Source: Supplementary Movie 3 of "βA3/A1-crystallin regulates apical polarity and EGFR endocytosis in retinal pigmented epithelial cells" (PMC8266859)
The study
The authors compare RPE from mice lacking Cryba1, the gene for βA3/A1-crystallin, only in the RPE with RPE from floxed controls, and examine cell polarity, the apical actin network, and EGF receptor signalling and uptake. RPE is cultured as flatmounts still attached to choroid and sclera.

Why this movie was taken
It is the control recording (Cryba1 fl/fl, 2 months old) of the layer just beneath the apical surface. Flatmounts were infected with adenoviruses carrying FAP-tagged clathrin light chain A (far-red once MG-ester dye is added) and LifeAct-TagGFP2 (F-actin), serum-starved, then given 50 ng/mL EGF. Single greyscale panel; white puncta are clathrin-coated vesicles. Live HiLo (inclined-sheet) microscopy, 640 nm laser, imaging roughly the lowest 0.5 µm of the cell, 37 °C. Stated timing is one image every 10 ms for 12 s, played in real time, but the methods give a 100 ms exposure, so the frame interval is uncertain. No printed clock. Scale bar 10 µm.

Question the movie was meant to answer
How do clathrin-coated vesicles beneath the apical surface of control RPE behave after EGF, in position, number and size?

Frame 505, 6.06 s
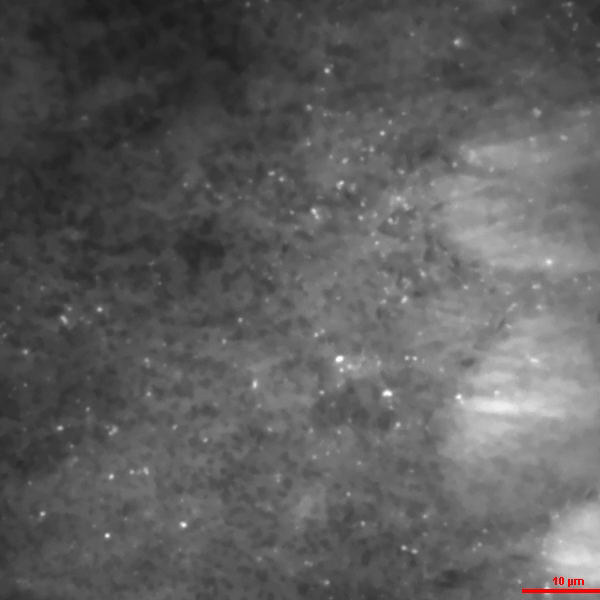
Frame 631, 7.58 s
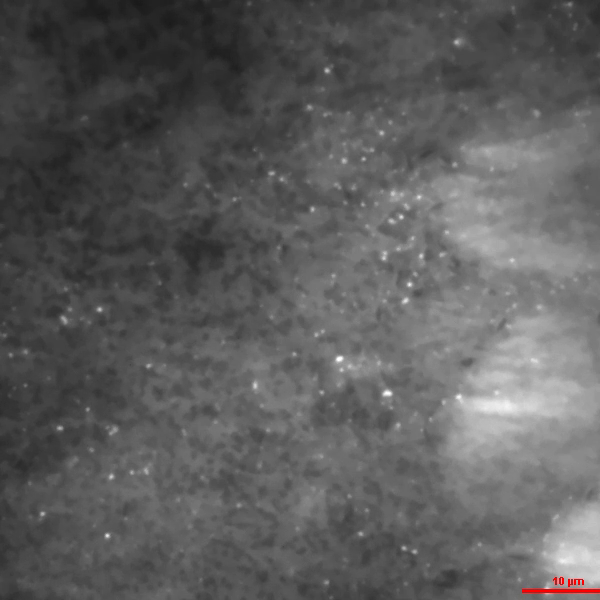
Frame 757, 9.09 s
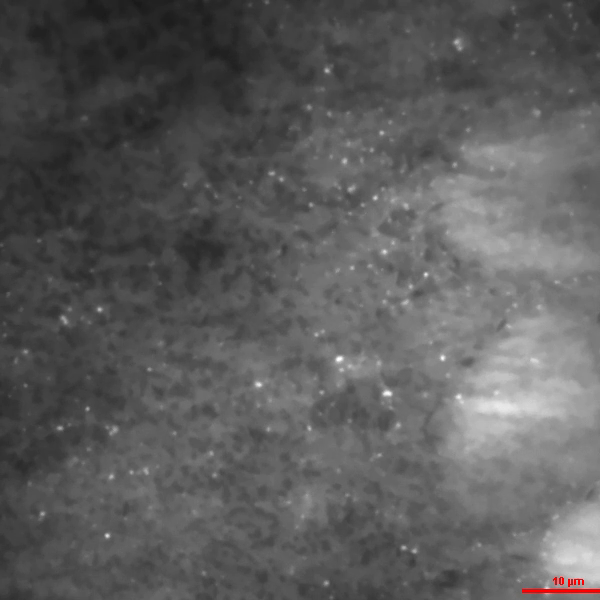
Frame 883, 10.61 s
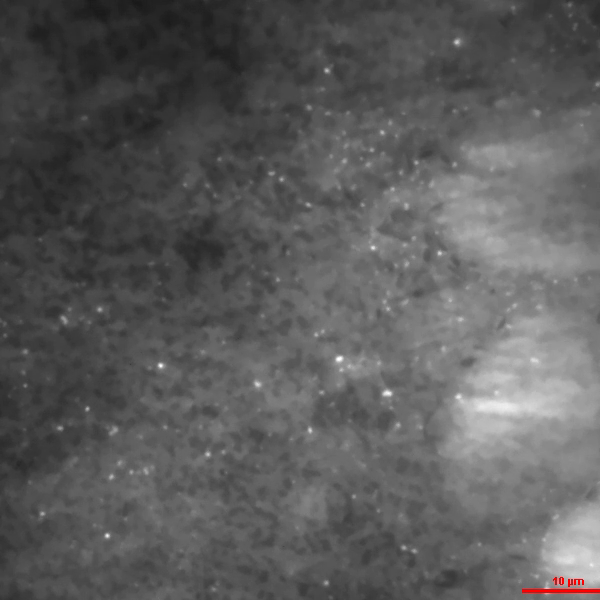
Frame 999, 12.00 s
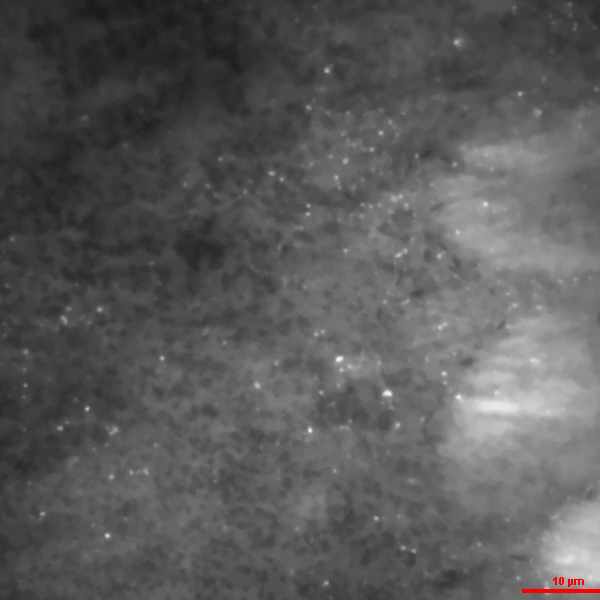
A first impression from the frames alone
A bright punctum dims strongly between two consecutive frames, which may let the movie constrain its own frame interval. Seen: a conspicuous punctum at 10.61 s (frame 883) is much fainter at 10.62 s (frame 884). Near 7.54 to 7.58 s an elongated punctum in the patch also fades within a few frames. Established: coat disassembly takes seconds in other cells, and a vesicle in crowded cytoplasm moves little in 10 ms. Inference: one-frame losses fit a real interval near the stated 100 ms exposure better than 10 ms, with carriers leaving a thin layer between frames. If so, lifetimes are about ten times longer and speeds ten times lower, which would put the 3 µm run in the myosin range. The ~0.1 s flares would then last about a second, closer to the scale of coat chemistry. Blinking of the dye or encoding artefacts could also give one-frame changes.

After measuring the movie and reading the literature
Sudden clathrin dimming cannot time the movie
A clathrin spot that briefly doubled in brightness and fell back did not vanish, and such reversible flicker of moving vesicles, by overlap or by drifting in and out of focus, cannot reveal the frame interval, which other evidence puts at about 12 thousandths of a second.

The step in question, 883 to 884, cannot be measured, because 884 is not decoded. Across 881, 883 and 885 the spot goes from 49 to 105 to 68 and is followed to frame 899. It flared and fell back; it was not lost. I first read this as two vesicles overlapping and parting, since a second spot is detected at 885. Fits with fixed spot width weakened that: they put a faint neighbour apart already at 883. Overlap and a brief change of one vesicle are now equally likely for this one event.

Both kinds probably occur. Of 50 one-frame flares on moving tracks, 26 gain a neighbour as they fall, against 18% at other times on those tracks; 24 do not. Among all 644 large drops only 61 gain one.

The broader observation holds. Drops above 40% occur in 4.8% of mobile pairs and in 0 of 13,371 immobile pairs in the control, also at matched brightness. That speaks against blinking and compression, although the cKO control is less clean (7 of 1,123) and long-lived spots were selected. Rises equal falls (513 and 501; 420 and 420 in cKO), which speaks against disassembly, a one-way process taking 6-10 s elsewhere. Faster-moving spots drop more often. Vesicles wandering through a thin layer would do this; the axial motion is inferred, not seen, and the blurring expected of it is small.

These drops cannot time the movie. The pixels fix how far a vesicle moves per frame, so fast vesicles at 12 ms and slow ones at 100 ms are lost equally often. Implied diffusion coefficients are 0.63 or 0.076 um2/s; I cannot exclude either.

Other evidence favours 12 ms: 1000 frames in 12 s, and tracked speeds of about 5 um/s on that clock against about 0.6 on a 100 ms clock, where Fig. 5e plots about 4.6. Against it stand the 100 ms exposure in Methods, probably carried over from TIRF, and spot survival that resembles TIRF on a 100 ms clock, weakened by bleaching. Only raw timestamps would settle it.

Nearest opened paper: PMC9798377, where velocity depends on frame rate. The same caution applies here, since velocity correlation is near zero. The proposed tenfold rescaling of lifetimes and speeds is not supported.

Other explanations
1. Interval ~100 ms (8%). For: Methods give 100 ms exposure for HiLo; spot survival in HiLo (0.60 to 0.44 from lag 40 to 320 kept frames) fits the TIRF decay better on a 100 ms clock than on 12 ms. Against: 1000 x 100 ms is 100 s, not 12 s; Fig. 5e speeds would be about eight times too high. The survival test is weak because detected spots fall from 344 to 213 per frame, consistent with bleaching, and populations differ.
2. Dye blinking or codec (under 3% as the main cause). Against: 0/4,044 matched immobile control pairs. Caveat: 7/1,123 in the cKO, and immobile tracks were selected for lasting at least 40 kept frames; 3 of 42 immobile control track ends had amplitude >=20, so a few such losses could hide there.
3. Coat disassembly (under 3% as the main cause). Against: rises equal falls; published uncoating takes 6-10 s.
4. Tracking identity swaps. Some drops may be swaps; restricting to isolated spots keeps the result. Size unmeasured.

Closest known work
PMC8266859 (source, opened): same movie and speed plot; no account of dimming or timing.
Nearest: PMC9798377 (opened at passages): in A549 cells apparent particle velocity depends on frame rate while diffusion constants stay comparable; same caution, different particles and cells.
PMC2731173 (opened at passages): uncoating takes 6-10 s, and axial position is read from TIRF intensity; slow surface pits, not 24 ms flicker of mobile vesicles.
PMC11245105 (opened at passages): 50 nm particles in yeast tracked at 100 Hz; no clathrin.
PMC13686540 (abstract opening only): missing timestamps limit reuse.
Left as new: only the quantified flicker in these two movies and the internal timing check, neither a new biological finding.

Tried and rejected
First conclusion that this event was a clean split of two overlapped vesicles (85%): lowered to 45% after fixed-width fits found the neighbour already separate at 883.
Spot-survival clock: nominally favours 100 ms, confounded.
Velocity autocorrelation: +0.037 at lag 1, then slightly negative; no persistent runs, no absolute clock.
Directed runs: 20-step windows reached 17.9 px net in control; none with net >10 px exceeded straightness 0.62; a 4-px link limit applies.
Camera specification search: nothing usable.

